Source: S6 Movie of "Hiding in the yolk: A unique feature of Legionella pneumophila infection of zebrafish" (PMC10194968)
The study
The authors inject Legionella pneumophila into zebrafish larvae to set up an infection model, and follow the bacteria and the larva's innate immune cells in the living animal.

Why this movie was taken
To watch macrophages and bacteria together from soon after injection. Larvae of the mfap4:mCherryF line (macrophages red) were injected in the bloodstream at 72 h post fertilisation with GFP-expressing bacteria (green). Three separate larvae are shown side by side: left, low dose (about 10^3) of wild type; middle, high dose (about 10^4) of wild type; right, high dose of the ΔdotA mutant, which lacks a working type IV secretion system. Each is a maximum projection of confocal z-stacks of the caudal area, larva mounted laterally, with bright field in grey. Filming ran from about 20 min to about 16 h after injection; printed clocks start at zero when filming starts. The panels do not all last equally long: at the end the middle and right ones are black because no image is left. Scale bars: 50 µm left and middle, 75 µm right (panel labels rotated). Frame interval not stated.

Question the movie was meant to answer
How do macrophages and bacteria behave towards each other over time, and does this differ with bacterial dose or strain?

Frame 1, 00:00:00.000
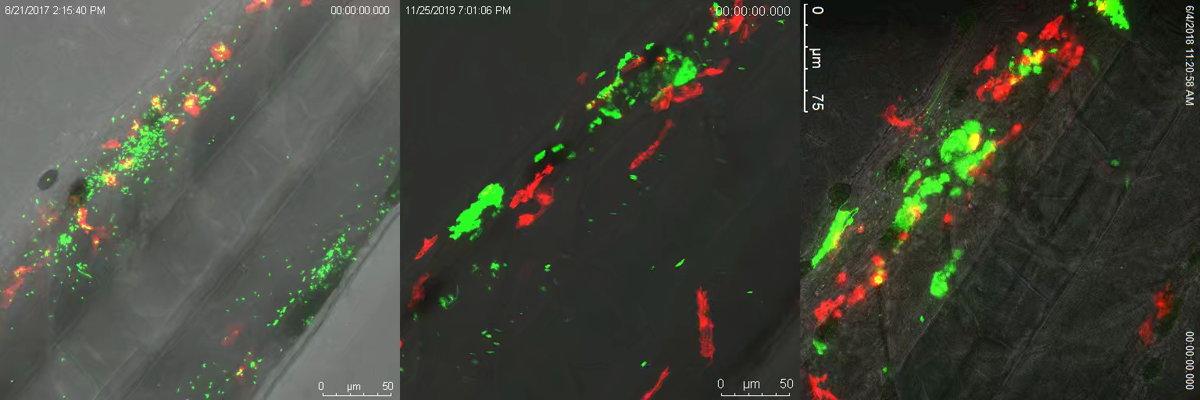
The caudal haematopoietic tissue and its venous plexus act as a blood filter in the zebrafish larva. Macrophages, marked here by mCherry under the mfap4 promoter, sit in and around slow-flowing vessels and capture particles; in other work, scavenger endothelial cells lining these veins also do so [PMC9665412]. Macrophages normally deliver engulfed bacteria to lysosomes. Legionella can block this through its Dot/Icm type IV secretion system, whose effectors remodel the vacuole into a replication niche. ΔdotA cannot deliver those effectors, so comparing it with wild type tests whether secretion decides the bacterium's fate, while the two wild-type doses test whether load can overwhelm the phagocytes.

About 20 minutes after injection, capture is already under way in all three larvae. In the low-dose larva, GFP bacteria are mostly scattered as small dots along the vascular tissue, and several macrophages overlap them, suggesting uptake, though a projection cannot prove it. In both high-dose larvae, bacteria form dense masses, the largest 45 to 65 µm long and so several cells in size, with macrophages alongside or partly overlapping. This is too early for much replication, and ΔdotA does it too, so the masses probably reflect trapping, clumping or uptake that needs no secretion. Those without mCherry may be extracellular aggregates or groups of unlabelled cells.

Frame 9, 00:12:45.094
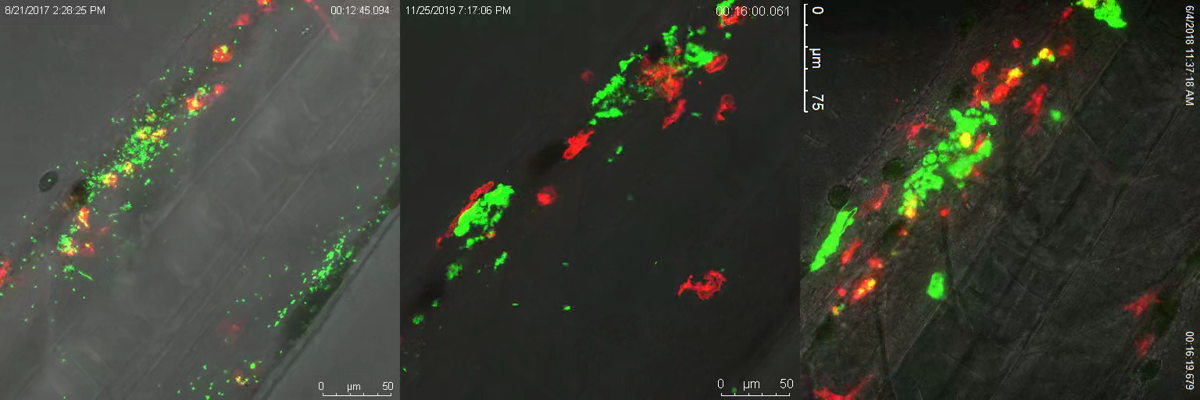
Macrophages are now moving onto the bacteria, and the dose already shapes what they can do. In the low-dose larva, macrophages settle within the densest cluster and in the smaller group beyond the pigment cells; several hold bright GFP overlapping mCherry, consistent with continuing phagocytosis, though many single bacteria remain free of macrophage signal. A second cluster, along the opposite and probably dorsal edge of the tail, has almost no macrophages.

In the high-dose wild-type larva, macrophages converge on the upper masses, and by 16 minutes one is stretched along the flank of the large lower mass, which has changed from compact to lumpy. That cell is probably trying to engulf or pull apart an aggregate too big for one phagocyte. Fewer loose bacteria are visible, probably through capture or through being carried off in blood.

ΔdotA macrophages probably take up bacteria too: in the upper group, several round up around compact GFP while spread, GFP-free neighbours move away, and macrophage signal in the field falls by about a quarter. The large masses stay put, mostly without mCherry. Early contact therefore does not need Dot/Icm secretion. A macrophage away from the masses in the high-dose wild-type larva changes from elongated to branched, showing it is motile, not necessarily infected.

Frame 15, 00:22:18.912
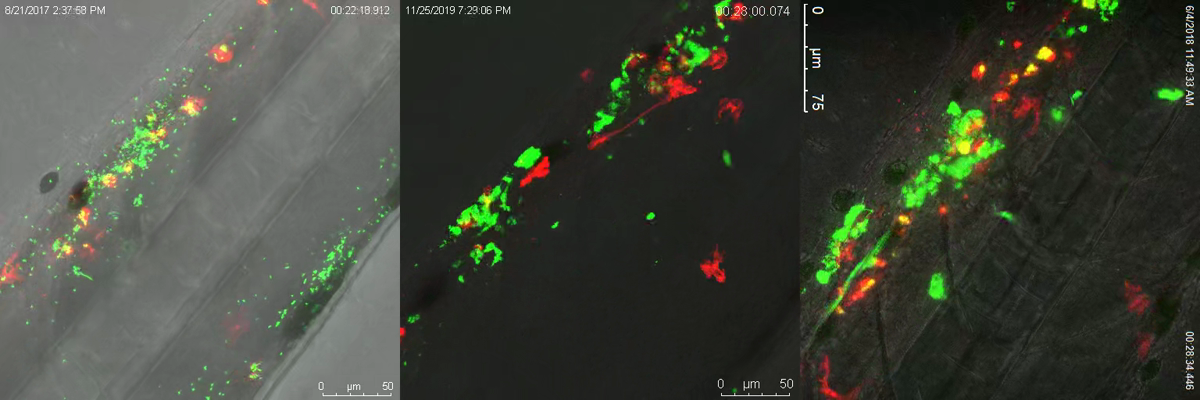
In both high-dose larvae the bacterial masses are now being reshaped, and this does not require Dot/Icm secretion. In the wild-type one, the lower mass opens into separate pieces with small patches of mCherry among them, as expected if a macrophage is working its way in. A compact clump has appeared just above it by 20 minutes, either detached from it or brought by blood, and a macrophage lies against it by 24. Another macrophage trails a thin process along the vessel, so these cells are still crawling.

The ΔdotA masses, static until now, also loosen, and a long GFP strand forms beside one, drawn out by flow or lying in a stretched cell. Cell-sized GFP bodies without mCherry appear away from the vessel and change place or shape between frames. These are probably bacteria-laden unlabelled phagocytes, perhaps neutrophils, though drifting clumps remain possible.

At low dose, GFP-containing macrophages barely move, and many bacteria beside them remain free of macrophage signal: contact alone is not clearing them quickly.

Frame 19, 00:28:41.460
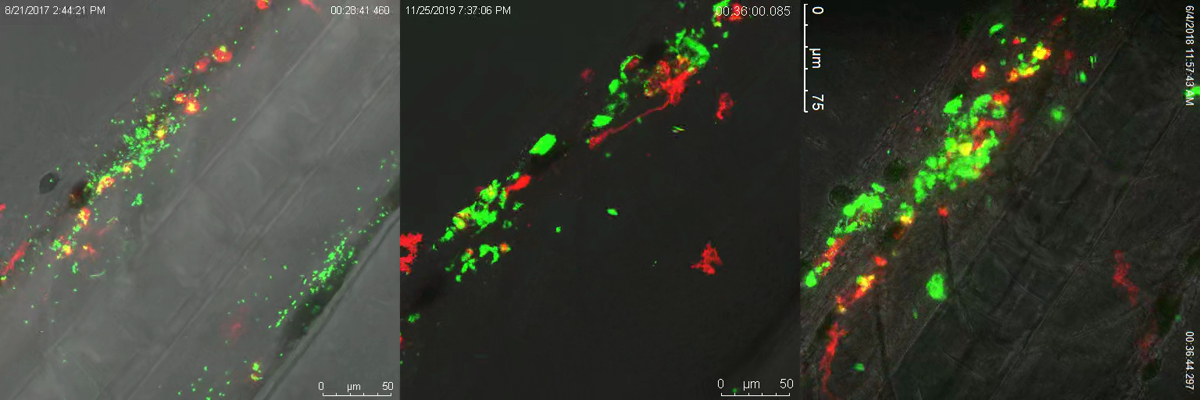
Macrophages are still being recruited, but touching a bacterial clump does not commit them to engulfing it. In the high-dose wild-type larva, the macrophage lying against the compact clump pulls away and crawls to the edge of the lower mass. It leaves the clump intact and free of mCherry, so the clump may be too large for one phagocyte or already inside an unlabelled cell. Another large macrophage enters farther along the vessel.

At low dose, a macrophage near one end of the cluster first extends a process toward it. Separate mCherry bodies then lie between the two, one carrying GFP, suggesting newcomers moving in while most infected cells stay put.

The ΔdotA strand vanishes within about four minutes, so it was probably a flow-drawn aggregate or a transiently stretched cell. The main mass breaks further into cell-sized lumps with mCherry between them. Two GFP bodies away from the vessel leave their positions while another stays fixed, so only some are mobile or drifting.

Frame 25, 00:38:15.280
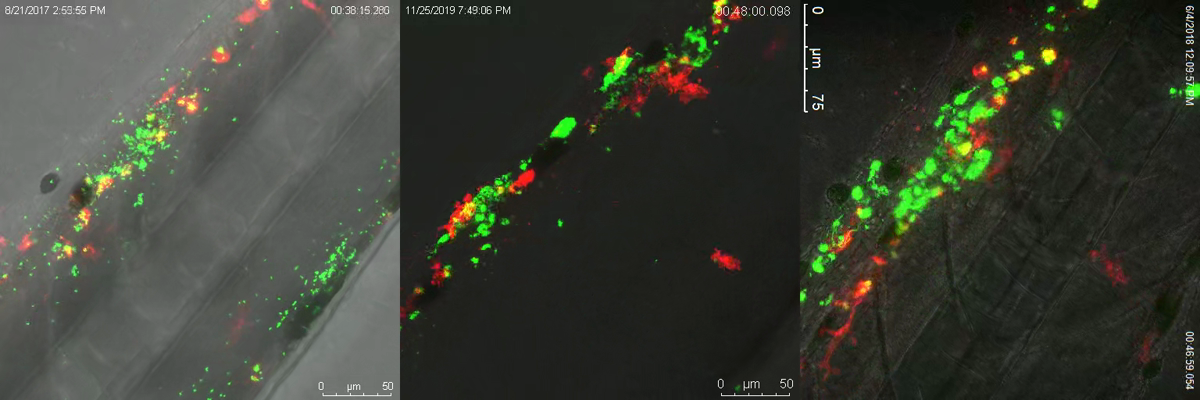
A macrophage at high wild-type dose now makes the move from recruitment to probable engulfment. The large cell that had entered along the vessel crawls roughly 40 µm in 12 minutes, touches the lower mass by 44 minutes and overlaps its GFP by 48, when part of the mass shows both signals. Uptake is likely, though cells stacked in the projection could look alike. Farther along, the macrophage with the trailing process retracts it and spreads beside the upper mass. The compact clump still lacks mCherry.

The ΔdotA mass resolves further into rounded, cell-sized GFP bodies spread along the vessel. This favours bacteria packed inside unlabelled cells, although small aggregates remain possible. The large GFP body away from the vessel, fixed until now, disappears within about four minutes, so it too could move or be carried off.

At low dose, one macrophage stretches toward the cluster beside the infected pair, while another crawls out of view. The infected cells and the bacterial cluster barely change, showing neither rapid clearance nor evident growth.

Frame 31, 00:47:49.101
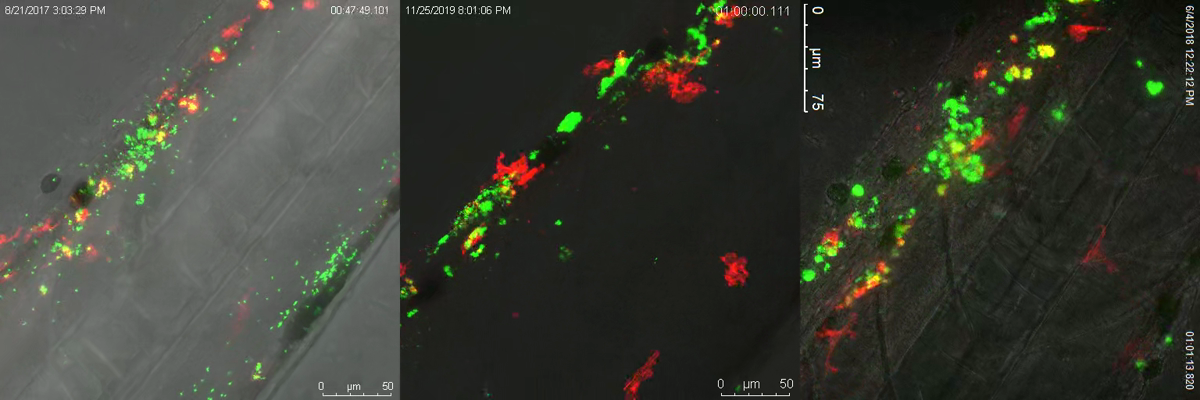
Contact at high wild-type dose is proving more fluid than engulfment. Macrophages stretch over the lower mass at 52 minutes, with much overlapping GFP, but by 60 a large one is spread at its upper edge, mostly free of GFP. My earlier reading of probable engulfment was therefore too strong: much of that overlap was probably a macrophage crawling over the bacteria. A smaller piece farther down still shows both signals and may have been taken up. The compact clump remains untouched, while another macrophage crawls in away from the vessel.

The ΔdotA mass loses its lower stretch within about 14 minutes, leaving a tighter group of rounded GFP bodies. Killing and digestion would hardly erase that much GFP so quickly, so departure of laden cells or washout is likelier. A GFP body away from the vessel shifts stepwise, as a migrating unlabelled phagocyte would.

At low dose, a macrophage elongates toward the infected cells, which stay put; the bacterial cluster hardly changes.

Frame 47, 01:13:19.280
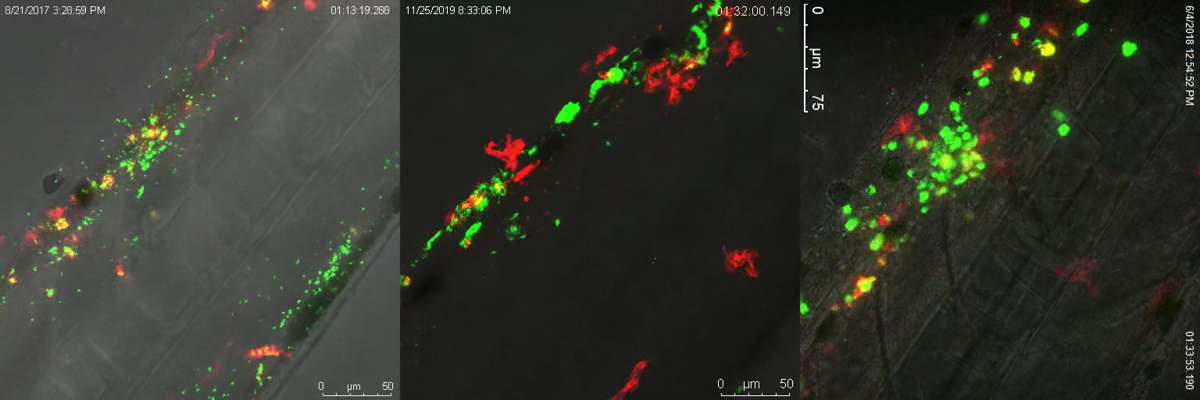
At low dose, an infected macrophage finally moves. The GFP-laden cell beside the main cluster holds still until 57 minutes. By 60 it is gone and a similar cell lies about 30 µm away, inside the cluster, so it probably crawled there. Its mCherry then spreads among the bacteria, so carrying a load has not immobilised it. Another macrophage reaches the infected pair, and one carrying some GFP arrives near the second cluster.

At high wild-type dose, a macrophage works over the lower mass until about 80 minutes, then backs out, branched and largely GFP-free. It leaves patches with both signals, perhaps other macrophages or shed material. The smaller piece I thought engulfed loses its mCherry by 72 minutes, weakening that reading. The compact clump stays untouched.

The ΔdotA mass separates into rounded bodies roughly 10 µm across; several briefly form a chain, then scatter. This strengthens the case for laden, mostly unlabelled cells, possibly neutrophils. Their GFP remains bright, so lacking secretion has not yet meant visible clearance. Macrophage signal around them has meanwhile dropped to about a third of its starting area. Some cells crawled off or rounded up, and heavily loaded ones may have died, as macrophages do after intravenous E. coli in zebrafish [PMC5105072].

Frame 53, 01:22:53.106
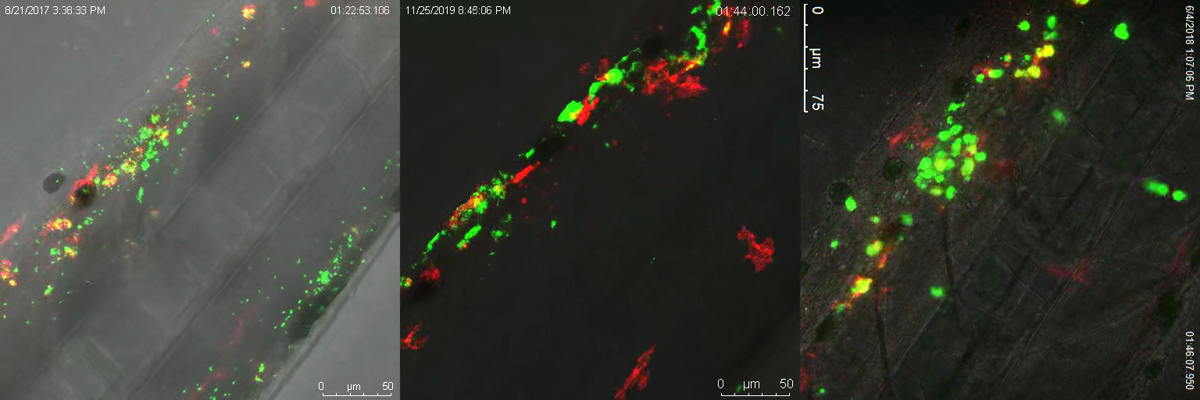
The compact clump at high wild-type dose finally attracts a macrophage. The branched cell beside the lower mass rounds up and crawls about 50 µm along the vessel, overlapping the clump by 100 minutes. By 104 it lies mostly along the clump's side and the shared signal has largely gone, so this is contact or probing, not demonstrated engulfment. The clump's GFP stays bright.

At low dose, a macrophage with little visible GFP leaves an infected neighbour, elongates past a pigment cell and reaches the next infected one in about 10 minutes. In the main cluster, much of the mCherry over the upper bacteria disappears by 83 minutes while their GFP remains, so some apparent infection there was probably a macrophage lying over bacteria. The GFP-carrying visitor near the second cluster is gone within about three minutes.

The ΔdotA cluster persists. One GFP body appears outside the vessel region by 102 minutes and two more by 106, consistent with laden, mCherry-negative phagocytes dispersing, though their origin is not seen.

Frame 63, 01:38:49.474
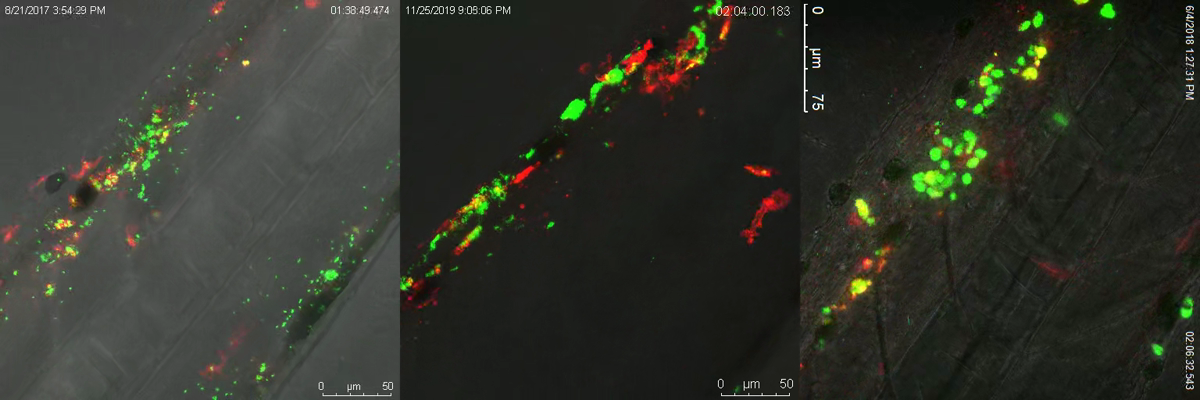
Macrophages continue to touch bacteria and move on, so encounter still isn't the limiting step in clearance. At high wild-type dose, the macrophage beside the compact clump leaves it within about 4 minutes and crawls roughly 50 µm to the upper mass by 112 minutes. The clump stays bright and without mCherry, so the contact was probably only probing. In the lower mass, a long piece shows both signals by 120 minutes, either engulfed or merely overlapped.

At low dose, the largely GFP-free macrophage shuttles around the pigment cell between infected neighbours, gaining no obvious GFP. Another reaches the top of the cluster by 96 minutes, but its mCherry there has mostly gone 3 minutes later. The infected cells keep their places and bright GFP.

The ΔdotA cluster persists, while rounded GFP bodies line up toward the neighbouring group by 127 minutes. Others outside the vessel disappear and new ones appear elsewhere, consistent with laden, unlabelled cells on the move, though drift remains possible.

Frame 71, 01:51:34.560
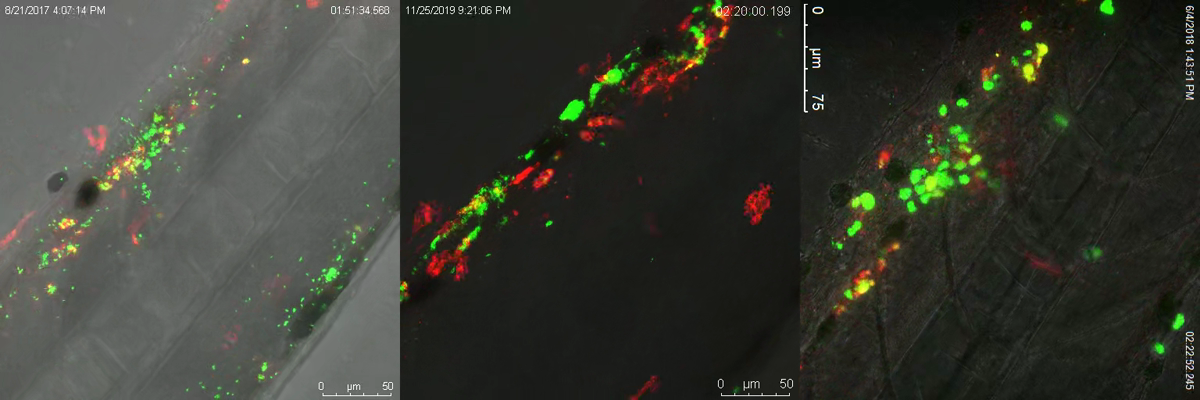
Macrophage recruitment at high wild-type dose is picking up, but the newcomers gather beside the bacteria without visibly taking them up. From 132 minutes, branched, largely GFP-free macrophages collect around the lower end of the lower mass, and by 140 more lie along the vessel near the compact clump, which stays bright and lacks mCherry. They probably follow bacterial products or inflammatory signals. A small body with both signals appears away from the vessel at 132 minutes and is gone by 140, possibly an infected cell passing through.

At low dose, the shuttling macrophage squeezes between the two pigment cells, then crawls about 25 µm out of the vascular tissue with no obvious GFP. A small infected body near the pigment cell also disappears. mCherry beside the main cluster shifts farther among the bacteria, whose GFP hardly changes.

The ΔdotA GFP bodies rearrange. The chain toward the neighbouring group thins, the main cluster persists and diffuse mCherry appears along its flank. One body that had carried both signals now looks mostly GFP-only, so its earlier overlap was probably an adjacent macrophage.

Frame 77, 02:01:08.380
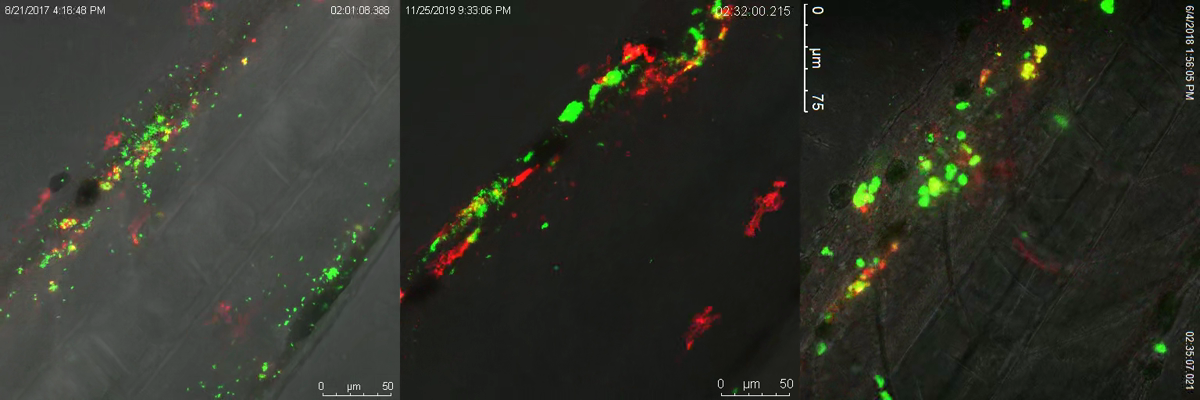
Macrophages at high wild-type dose do not stay where they gathered, so last interval's build-up was a transient visit rather than sustained recruitment. The branched cells at the lower end of the lower mass thin out until mainly one elongated macrophage lies along it by 148 minutes. The macrophage beside the compact clump is gone by 144, and the clump stays bright without mCherry. A rounded macrophage appears at the upper mass, then spreads along it by 152. Away from the vessel, one macrophage crawls roughly 45 µm in 8 minutes.

At low dose, the largely GFP-free macrophage that had left the vascular tissue stretches out, branches, then contracts at the cluster's edge, so it is still patrolling. mCherry inside the cluster concentrates toward its centre, probably as an infected macrophage shifts inward; GFP hardly changes.

The ΔdotA cluster loses many rounded bodies while several gather beside a nearby pigment cell. Laden, unlabelled cells redistributing fits better than killing, because the remaining bodies stay bright.

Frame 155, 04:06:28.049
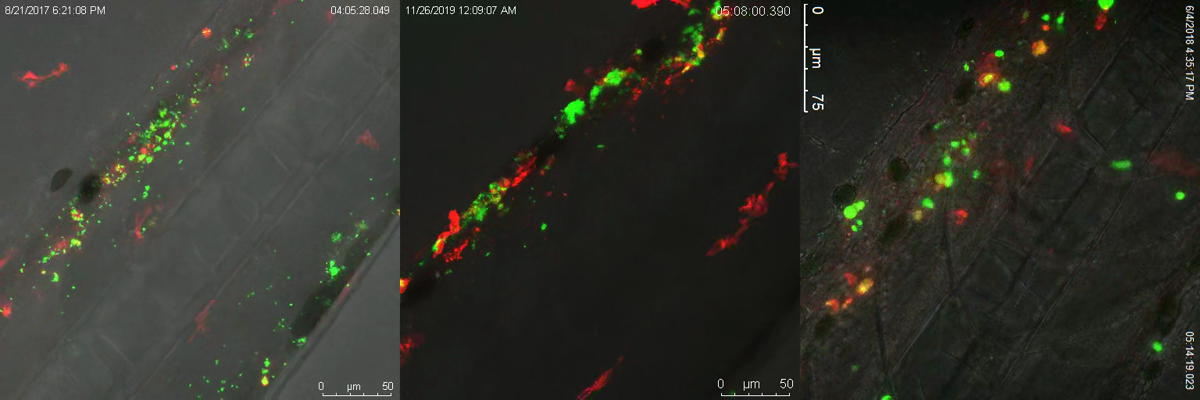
ΔdotA bacteria may now be starting to be digested. Between about 155 and 314 minutes their GFP area falls by nearly half, and the upper and lower macrophage-associated groups shift from mixed signal toward mCherry with less GFP, as expected if engulfed mutants are degraded, though exchange of cells is possible. The main cluster also shrinks. Dispersal must contribute, since one body outside the vessel creeps tens of micrometres and another appears beyond it.

At high wild-type dose, macrophages that settled on bacteria stop moving and break up. The one along the lower mass becomes a fixed string of mCherry beads by about 3 h 40, those spread at the upper mass thin to scattered specks, and a rod-shaped one near the pigment cell has not moved since 44 minutes. Dying cells would look like this, but nothing here reports death. Fresh macrophages still arrive: one lies against the compact clump at 176 minutes and is gone by 204. The clump's outline grows lumpier, yet its area stays near 200 µm², so little is removed. GFP in the lower mass thins somewhat.

At low dose, infected cells by the pigment cell mostly keep their places and GFP, while a GFP-free macrophage roams outside the vascular tissue. Bacteria in the second cluster condense into fewer, larger clumps, possibly inside unlabelled cells. Clear growth is not evident.

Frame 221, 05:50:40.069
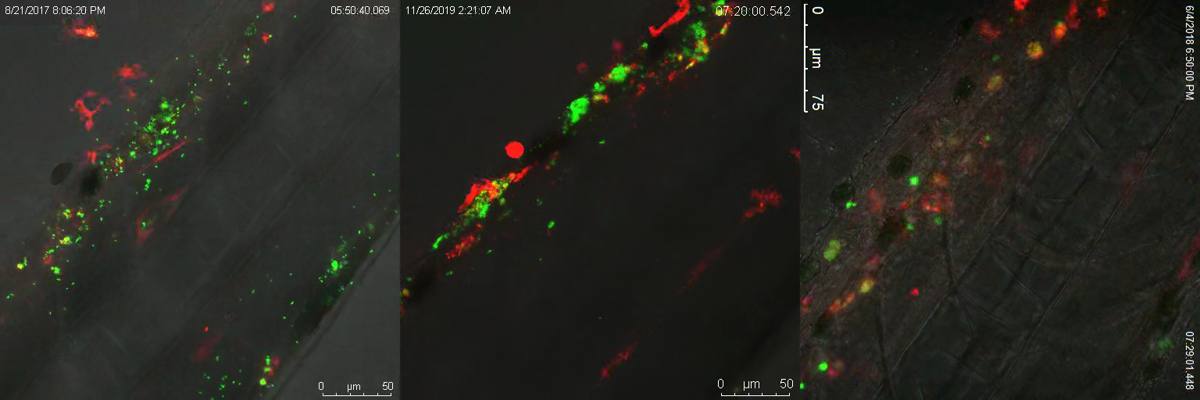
The ΔdotA bacteria lose much of their GFP, strengthening the case for digestion. The main cluster still has several bright bodies at about 6 h, but these become fewer and dimmer until mostly faint mixed or mCherry signal remains by 7.5 h, when GFP covers about an eighth of its starting area. Gradual dimming in place fits killing and GFP breakdown in phagosomes better than departure alone, although bodies outside the vessel also disappear and some focus change or bleaching may contribute.

At high wild-type dose, by contrast, the compact clump and the nearest part of the upper mass stay bright over a similar period, despite macrophage overlap near 7 h. Macrophages repeatedly cross the lower mass, yet its GFP pattern hardly changes. A branched macrophage just outside the vessel draws in its processes and becomes a smooth, GFP-free sphere about 14 µm across by 7 h 12, as a cell does when it rounds up to divide or die.

At low dose, branched macrophages gather outside the vascular tissue from about 5 h, most without obvious GFP. At least one carries GFP: it leaves the edge of the main cluster at about 5 h 15 and is out in the fin fold by 5 h 40, so some bacteria leave the tissue inside macrophages. The cluster persists without clear growth, its GFP reduced to about half the starting area.

